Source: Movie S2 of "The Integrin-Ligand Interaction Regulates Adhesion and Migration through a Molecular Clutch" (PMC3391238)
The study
The authors compare adhesion and migration on different substrates, using CHO.B2 cells given different integrins and other cell types that carry these integrins naturally, and test what myosin II does.

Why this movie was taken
It shows a leukocyte model, HL-60 human promyelocytic leukaemia cells, which the authors differentiate into neutrophil-like cells. Cells express the adhesion protein paxillin tagged with mCherry, shown in inverted contrast (dark = more signal). Left and centre panels: cells on fibronectin (Fn). Right panel: ICAM-1. Labels in the first frame read mLCDD/Pax (left) and mLCAD/Pax (centre), which probably mean co-expressed phospho-mimetic myosin light chain mutants (RLC-D,D and RLC-A,D); the right label, aAt/Pax, is not explained. The black blocks are empty space and label background. Probably TIRF, which images near the coverslip. One frame every 2 s for 4 min. No scale bar; panels may differ in magnification.

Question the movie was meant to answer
Where in these cells does paxillin signal appear, in what form, and how does it change over time on each substrate?

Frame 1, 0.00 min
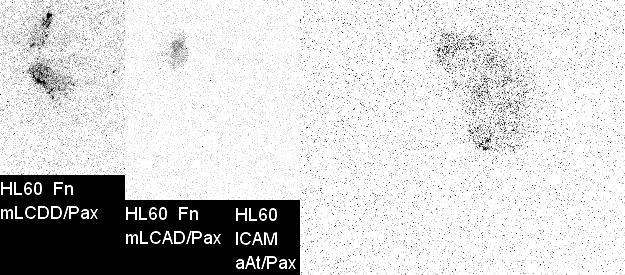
Neutrophil-like HL-60 cells are attaching to protein-coated glass through integrins, the receptors that couple an external ligand to the actin cytoskeleton. In leukocytes generally, β1 integrins bind fibronectin and β2 integrins such as LFA-1 bind ICAM-1. Paxillin is a scaffold recruited to the cytoplasmic side of engaged integrins, so concentrated mCherry-paxillin suggests adhesion complexes, while even signal is probably a cytosolic pool close to the glass. Myosin II pulls on these complexes through actin. In other cells, RLC-D,D, which mimics double phosphorylation, favours stable actomyosin bundles and large adhesions, whereas RLC-A,D mimics phosphorylation at Ser19 alone. The movie tests whether fast, amoeboid-type cells build such adhesions, and whether ligand or myosin state matters.

At the start, paxillin is mostly diffuse. The mLCDD cells on fibronectin show the strongest local enrichment: a narrow streak with a dense tip, and a wedge-shaped patch densest along one end, which could be two cells or parts of one. The mLCAD cell has only a small, faint contact. The ICAM-1 cell has a broad, elongated footprint, slightly denser at both ends, without clear elongated focal adhesions, although noise could hide small ones. One frame cannot reveal front, rear or adhesion lifetime.

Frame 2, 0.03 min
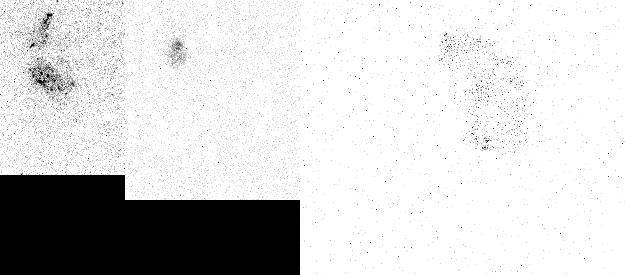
Over these 2 s, none of the cells clearly moves, spreads or builds a new adhesion. The ICAM-1 cell keeps the same outline and its slightly denser ends. Its paxillin looks much fainter, but the cell-free background fades with it, so this is a change in exposure or display scaling rather than paxillin leaving the membrane. The mLCAD cell's small contact is also unchanged.

In the mLCDD panel, the streak keeps its dense tip and its overall strength, so that enrichment outlasts a single frame, as expected if paxillin is held there by engaged integrins, although a thicker or closer-apposed cell edge could look the same. The wedge-shaped patch keeps its densest region in almost the same place and at nearly the same strength; its speckled texture differs between the two frames, but speckle this fine is mostly single-frame noise and is no evidence of redistribution. In other cells, even small nascent adhesions usually last tens of seconds, so this interval is too short to judge turnover.

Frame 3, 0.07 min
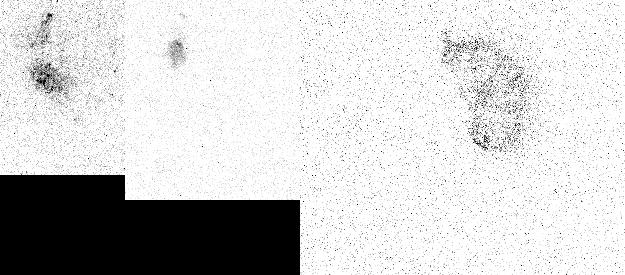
The mLCDD cell's trailing streak begins to lose paxillin: its signal drops by about a quarter in these 2 s, while the wedge-shaped patch does not fade and keeps its densest part in place. Because only the streak weakens, bleaching or a display change is unlikely; either paxillin is leaving contacts along the strand or the strand is lifting from the glass. Its dense tip remains.

The ICAM-1 cell has not clearly moved after 4 s. Its paxillin looks stronger again, but its cell-free background rises too and the outline holds, so the scaling reading stands and this is not recruitment. Paxillin spreads across the whole footprint, with one small dense patch at the narrow end's corner that was also there in both earlier frames. Its persistence makes noise less likely. It could be a small cluster of engaged integrins, probably β2, or membrane lying closer to the glass. No elongated focal adhesions are resolved.

The mLCAD cell's contact is still compact and unstructured; a barely visible mark just beyond it could be a second light contact, but needs to recur.

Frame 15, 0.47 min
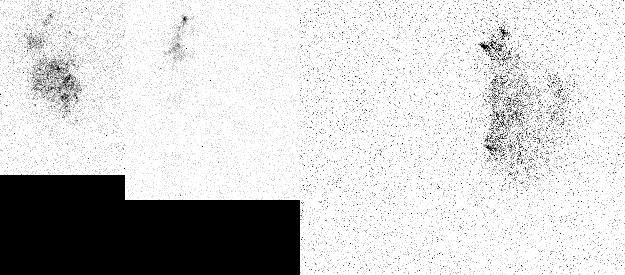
The ICAM-1 cell polarises and migrates sideways, across its long axis. It first withdraws its side arm within about 4 s, then its broad, diffuse front advances steadily, while paxillin gathers at the two corners of a straight, slightly concave rear edge. The corner patch noted earlier stays almost in place and a stronger one forms at the opposite corner by 0.27 min, so these are probably integrin-anchored rear contacts, with actomyosin tension between them shaping the edge. A second small patch appears beside the newer corner by 0.40 min. The front builds no comparable adhesions.

On fibronectin, the mLCAD cell's faint mark recurs and sharpens into a dense tip joined by a thin strand to the original contact, which fades. This is probably a tether under load, though a new protrusion is possible. The mLCDD streak weakens as the wedge broadens away from it and gains dense spots, suggesting a trailing tail losing adhesion; bleaching alone would not strengthen one region while another fades.

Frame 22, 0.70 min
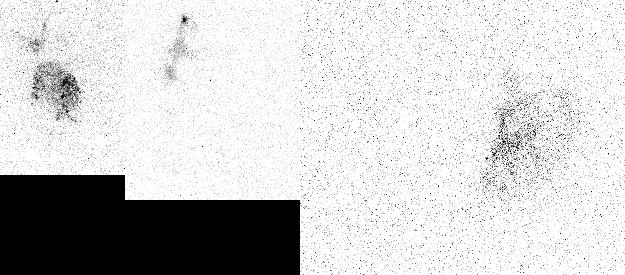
The ICAM-1 cell releases its rear. The newer corner stays paxillin-dense until about 0.57 min, pales and is displaced inward by 0.60, is drawn into a thin stalk by 0.67, and has almost gone by 0.70. That sequence fits paxillin leaving as integrin contacts weaken, probably under myosin-driven rear tension, although membrane peeling off the glass would look similar. The older corner's spot loosens from 0.53 and blurs into a broad, diffuse flank by about 0.63. Paxillin also forms a faint, broad patch just behind the front edge from about 0.40, which fades by 0.70; it is much weaker than the rear contacts and could be membrane lying closer to the glass. The newer rear contact therefore lasted only some 25 s.

On fibronectin, the mLCAD cell keeps its dense tip fixed while a new patch forms at the opposite end from about 0.60 min, favouring an anchored tail behind a spreading cell. The mLCDD wedge concentrates paxillin along both flanks by 0.70, especially the one with spots, and small spots appear near its advancing margin. Its streak keeps fading, although the basal patch behind the wedge strengthens until about 0.60, so the tail is losing adhesion unevenly.

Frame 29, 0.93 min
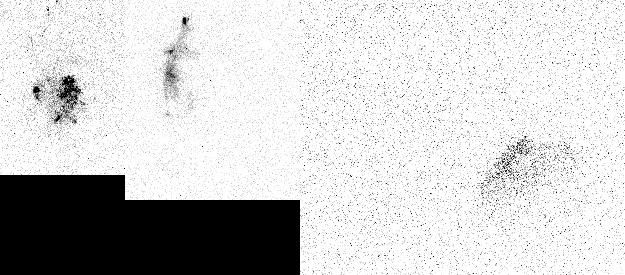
The ICAM-1 cell completes its rear release and begins to turn. The stalk shortens and thickens by 0.73 min and is absorbed into the body by 0.77, while the opposite side barely advances, so the footprint shrinks to less than half its 0.53 min area by 0.93. Such fast recoil fits stored cortical tension, probably myosin-driven, pulling in a freed tail. The rear edge re-forms obliquely, swung well round from its earlier direction, with a diffuse paxillin band along it, slightly denser at its upper corner by 0.93. This could be weak rear contacts rebuilding, or simply a thicker cell edge.

On fibronectin, the mLCDD cell loses its streak and basal patch between about 0.73 and 0.87 min, so the trailing tail lets go. Its body concentrates paxillin into a compact spot on one flank and a cluster on the other, with the area between clearing. A small spot near the advancing margin stays in place and strengthens from about 0.70, behaving like a young contact at the front.

The mLCAD cell keeps its dense tip anchored while its newer patch strengthens and a faint, broad margin spreads beyond it, supporting protrusion away from a fixed tail.

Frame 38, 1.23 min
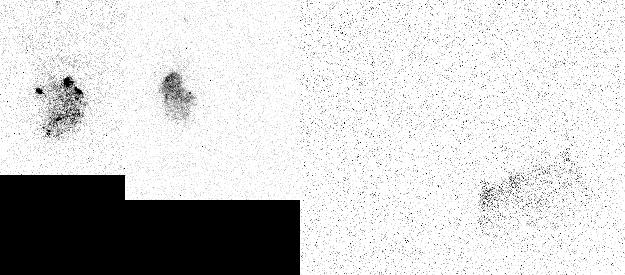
The mLCAD cell on fibronectin releases its anchored tail. The tip stays paxillin-dense until 1.03 min; by 1.07 it and the strand behind it have both lost most of their signal, while the side contact has not yet moved. The side contact is then pulled into a compact body by about 1.20. Release at the tip thus precedes the visible recoil of the tail base, which fits stored tension, probably myosin-driven, acting once the anchor fails; but tip and strand fade within one 2 s step, so failure of the integrin contact cannot be ordered against thinning, snapping or lifting of the strand. A faint dot stays where the tip was until about 1.20, perhaps material left on the fibronectin.

The mLCDD cell condenses its cluster into a compact spot with a smaller neighbour, and the opposite flank's spot persists. Its body extends away, while the fixed spot formed near the front is now joined by a faint dense line as the margin moves past it by 1.20. The fixed flank spots probably anchor its rear and sides.

On ICAM-1, the cell's rear edge moves forward and keeps rotating, so the cell has now turned by almost a right angle from its first course. Paxillin gathers at both ends of the new edge from 1.13 min, stronger at one, suggesting a second cycle of rear contacts.

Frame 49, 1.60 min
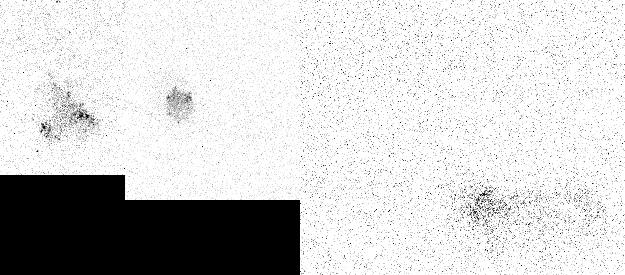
The mLCDD cell on fibronectin releases its anchors one after another while gathering paxillin farther forward. The isolated flank spot holds until 1.30 min, is faint by 1.37 and gone by 1.47. The main compact spot then narrows along the axis of retreat and vanishes between 1.53 and 1.60, leaving a diffuse, tapering rear. That stretching suggests a loaded rear contact being pulled before its integrins let go. Of two forward clusters, one strengthens from about 1.30 to 1.50, while the other peaks near 1.37 and then weakens somewhat without disappearing; both are probably newer contacts. The whole footprint's paxillin roughly halves between 1.33 and 1.60, so the anchors are lost faster than they are replaced. The lost spots had lasted roughly 35 to 40 s, so this myosin mutant has not stabilised long-lived adhesions here.

The mLCAD cell draws in its rear lobe and rounds up, with only small, weak spots at its rear corners.

On ICAM-1, one rear corner concentrates paxillin and stays nearly fixed, then becomes more diffuse by 1.60. The opposite corner forms a brief point from 1.37 to 1.47, then loses it as that end spreads outward.

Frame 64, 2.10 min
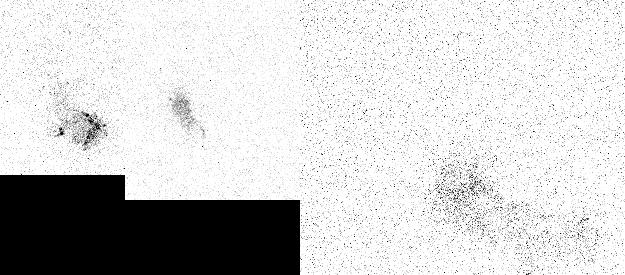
The mLCDD cell on fibronectin rebuilds its adhesions at the newly spread side while a trailing lobe collapses. Paxillin concentrates in its main forward cluster by 1.77 min as a rounded footprint spreads beyond it. By 2.10 that density resolves into a bent row of spots along the advancing side, the uppermost staying nearly fixed, as expected of integrin-anchored contacts. The other forward cluster shrinks to a compact spot and slides toward the body; it is probably a loaded contact slipping inward.

The mLCAD cell stays compact until about 1.87 min, then extends a thin process away from its former rear corners. Its paxillin remains mostly diffuse, so this is probably protrusion with little adhesion assembly.

On ICAM-1, one end spreads outward and partly rearward while the opposite arm swings forward. The arm's corner holds a weak paxillin density nearly in place from about 1.67 to 1.93, long enough to be a real if light contact rather than a flicker, and loses it by about 2.0. This suggests turning or competing protrusions, again without elongated adhesions.

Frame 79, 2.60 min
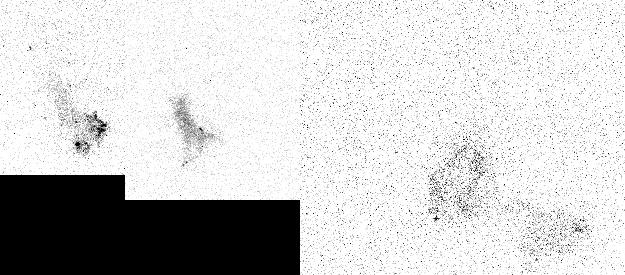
The ICAM-1 cell stretches between two competing ends. The paxillin-containing bridge between its lobes fades from about 2.27 min and is barely visible by 2.53, probably because membrane under tension thins or lifts off the glass, though two separating cells are possible. One lobe reaches outward and clears centrally, leaving paxillin around its margin and a rear-corner spot from 2.53. The other keeps a compact, nearly fixed corner, probably its anchor.

The mLCDD cell loses its inward-sliding spot by about 2.33, which fits a failing contact. Its bent row merges into a dense patch, then splits, with a smaller cluster separating from 2.33 as the area between clears. That side stops advancing while a diffuse arm lengthens opposite, so the side I called advancing may be becoming an adhesive rear.

The mLCAD cell forms a separate faint contact from 2.27, which condenses to a tip and joins the body by 2.60 as another process spreads. This is probably a protrusion touching down, with paxillin still mostly diffuse.

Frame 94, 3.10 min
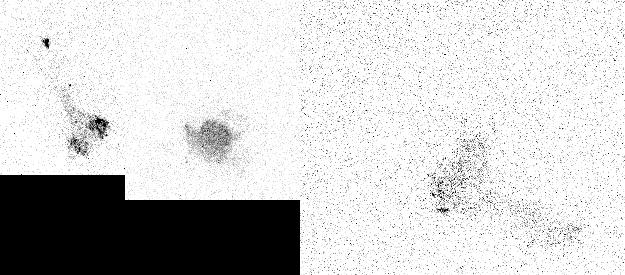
The mLCDD cell on fibronectin anchors the end of its lengthening arm and stops travelling. A paxillin spot appears there by 2.77 min and strengthens in place while the arm thins to a faint strand. At the opposite end, its main cluster condenses along the outer edge from 2.87, while its neighbour stays separate. The cell is probably stretched between integrin contacts at both ends, so the arm could be a tether, and my suggestion that it was a front is uncertain.

The mLCAD cell pulls its processes into a rounded footprint between 2.67 and 2.87, leaving a side stub; the spot at one process tip stays where it was until about 3.07, perhaps left on the fibronectin. Its broad, smooth paxillin increase suggests closer membrane apposition rather than adhesion assembly.

On ICAM-1, the bridge becomes visible again from 2.77, favouring one stretched cell over two. The larger lobe's clear centre fills, and its rear corner shifts slightly inward and condenses into a short bar by 3.10. The opposite lobe narrows; its corner density fluctuates but persists, and the arm's end starts to creep inward after 3.00, as if that anchor is slipping under load.

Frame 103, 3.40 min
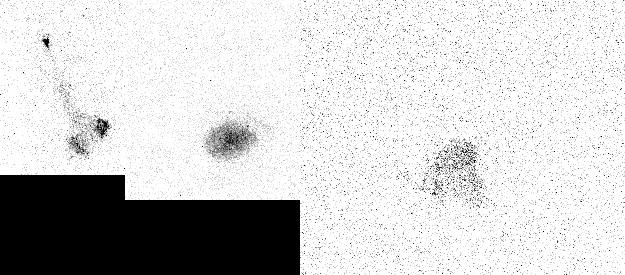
The ICAM-1 cell resolves its tug-of-war by releasing the long arm. The arm's end first creeps inward while its paxillin density slides with it and condenses, being strongest at 3.23 min; the density then disperses by 3.27, and most of the arm recoils toward the larger lobe by 3.30, leaving a stub by 3.40. Slow slipping, then loss of the end contact, then a jump within about 2 s fits an integrin contact dragged under load until it fails and releases stored tension, probably myosin-driven, and confirms one stretched cell. The retained lobe's bar loosens by about 3.20 and its corner keeps only weak, shifting densities. A narrow process at its far end is withdrawn by 3.40. The footprint then shrinks by more than a third from its 3.20 area, and paxillin piles into a dense block near that process's base, probably thickened or closer-apposed cell body.

The mLCAD cell absorbs its side stub, spreads a faint margin on the opposite side by 3.20, and shifts its body that way. By 3.40 its footprint is compact and centrally dense, without discrete adhesions, suggesting closer membrane or a thicker cell body.

The mLCDD cell stays stretched: its tip anchor has held for almost 40 s while the main cluster condenses outward.

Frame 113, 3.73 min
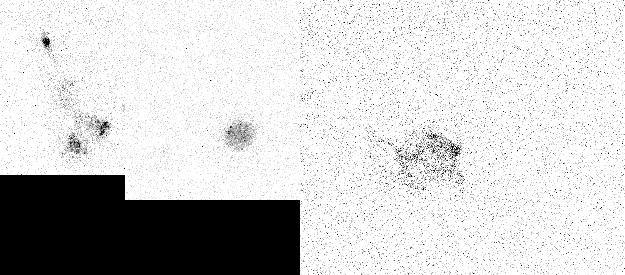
The ICAM-1 cell re-polarises after releasing its arm. One side spreads from about 3.5 min as a thin, mostly diffuse lobe, and a narrow process reaches beyond it by 3.73. The opposite edge moves in slowly behind, and its lower leg shortens. Paxillin, first spread through a dense block, gathers along this retreating edge and at its two corners by 3.67, with one corner still compact at 3.73. This resembles the earlier rear-corner pattern, probably weak β2-integrin contacts under actomyosin tension, although a thicker edge could contribute.

The mLCAD cell shrinks to a small, round, fainter footprint without discrete spots: between 3.33 and 3.73 it loses about 60% of its area and 70% of its paxillin signal while the cell-free background stays steady. It is probably withdrawing from fibronectin as its membrane lifts.

The mLCDD cell's tip anchor has now held for almost a minute, longer than the flank spots it lost earlier, and the cell body has stayed in place meanwhile. Its two basal clusters also persist, but the larger one becomes smaller and looser. Long-lived contacts therefore coincide with a stalled cell, though which causes which cannot be read here.

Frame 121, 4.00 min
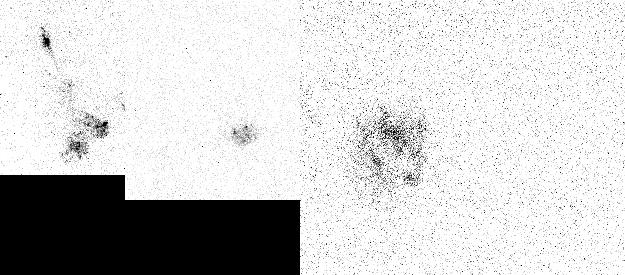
The ICAM-1 cell completes another rear-release cycle. Its compact paxillin corner holds until about 3.83 min, is drawn into a point by 3.87, fades by 3.90 and is gone by 3.93, leaving a straighter rear edge. This again fits a loaded, probably β2-integrin contact failing under actomyosin tension. The diffuse front spreads throughout, so advance does not wait for release: from 3.73 to 4.00 the footprint grows by more than half and its paxillin signal by about 80%. A patch at the lower margin from 3.83 stays nearly fixed and condenses as the rear edge reaches it, suggesting that a contact formed along the side becomes the next rear corner. The denser patch beneath the body shifts instead, so it may be closer membrane or thicker cytoplasm.

On fibronectin, the mLCDD cell's tip anchor has now lasted over 70 s. It looks more elongated along a sharper strand by 4.00, consistent with tension; both basal clusters persist. The mLCAD cell's footprint keeps shrinking and fading without discrete adhesions, supporting withdrawal from the substrate.

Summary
The neutrophil-like cells crawl by spreading a mostly paxillin-diffuse front while small, paxillin-rich contacts, probably clustered integrins, hold the sides and rear until they fail. On ICAM-1, the cell moves sideways by 0.47 min with paxillin at both rear corners, then releases one corner, recoils (0.60-0.77) and turns by almost a right angle by 1.23 as its footprint more than halves. It stretches between two lobes (2.27-3.20), the long arm's end contact slips, fails and the arm snaps back by 3.30, then the cell re-polarises and releases another corner (3.83-3.93). On fibronectin, the mLCAD cell loses its tail anchor (1.03-1.07), recoils, spreads with diffuse paxillin, and shrinks from about 3.4 min, probably lifting off. The mLCDD cell forms the most distinct spots. Several release in turn between 1.30 and 1.60; from about 2.1 min the cell stalls, and a tip anchor (from about 2.7) and basal clusters hold it stretched to the end. Recoil fits myosin-driven tension, as in mouse neutrophils whose tail retraction depends on RhoA and myosin [PMC3808352], but myosin was neither imaged nor inhibited here.

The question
Partly answered. On both ligands, paxillin is mostly diffuse under the body and front, with compact spots at rear corners, flanks or tail tips; I saw no large, elongated focal adhesions, unlike the companion movie's CHO.B2 cell with α5 on fibronectin, which keeps many elongated paxillin adhesions behind its edge. On ICAM-1, rear-corner spots form and disperse, often within tens of seconds (0.47, 0.70, 3.10, 3.83-3.93 min), and the front shows at most a faint patch (0.40-0.57). On fibronectin, the mLCAD cell has a transient tip (0.47-1.03) and otherwise mainly diffuse signal (3.10), while the mLCDD cell has denser spots and clusters (1.60, 3.10, 4.00), some at its spreading side (a fixed spot near the front from 0.70, a row at 2.10). Noise could hide small front adhesions on ICAM-1. With one or a few cells per panel, and ligand changing along with construct, the movie cannot separate the effects of ligand and myosin.

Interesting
1. Contacts fail before the cell recoils. The ICAM-1 arm end slides inward with its paxillin spot condensing (3.10-3.23), the spot disperses (3.27), and only then does the arm snap back (3.30). Such a contact may slip, then break under load. The order is fairly clear there; in the mLCAD tail, tip and strand fade within the same 2 s (1.03-1.07), before the tail base recoils. The cause is uncertain, because membrane lifting would also dim the signal. Faster imaging of paxillin with a membrane marker and an integrin, with and without blebbistatin, would test this.

2. On ICAM-1, a side patch stays nearly fixed and becomes denser as the rear edge reaches it (3.83-4.00). Rear anchors may mature from side contacts under load rather than form anew. Confidence is low to moderate, from one event. Tracking many patches with tagged β2 integrin and traction microscopy would test it.

3. In the mLCDD cell, early flank spots last about 35-40 s while the cell travels, but once it stalls a tip anchor lasts over 70 s (2.77-4.00) and a basal cluster about 100 s (from 2.33). The same cell does both, so the myosin mutant alone cannot explain the difference; load, position or stalling may. The lifetimes are clear; the explanation is a guess. Comparing lifetimes across mutants on the same ligand, and severing the strand by laser, would distinguish these.

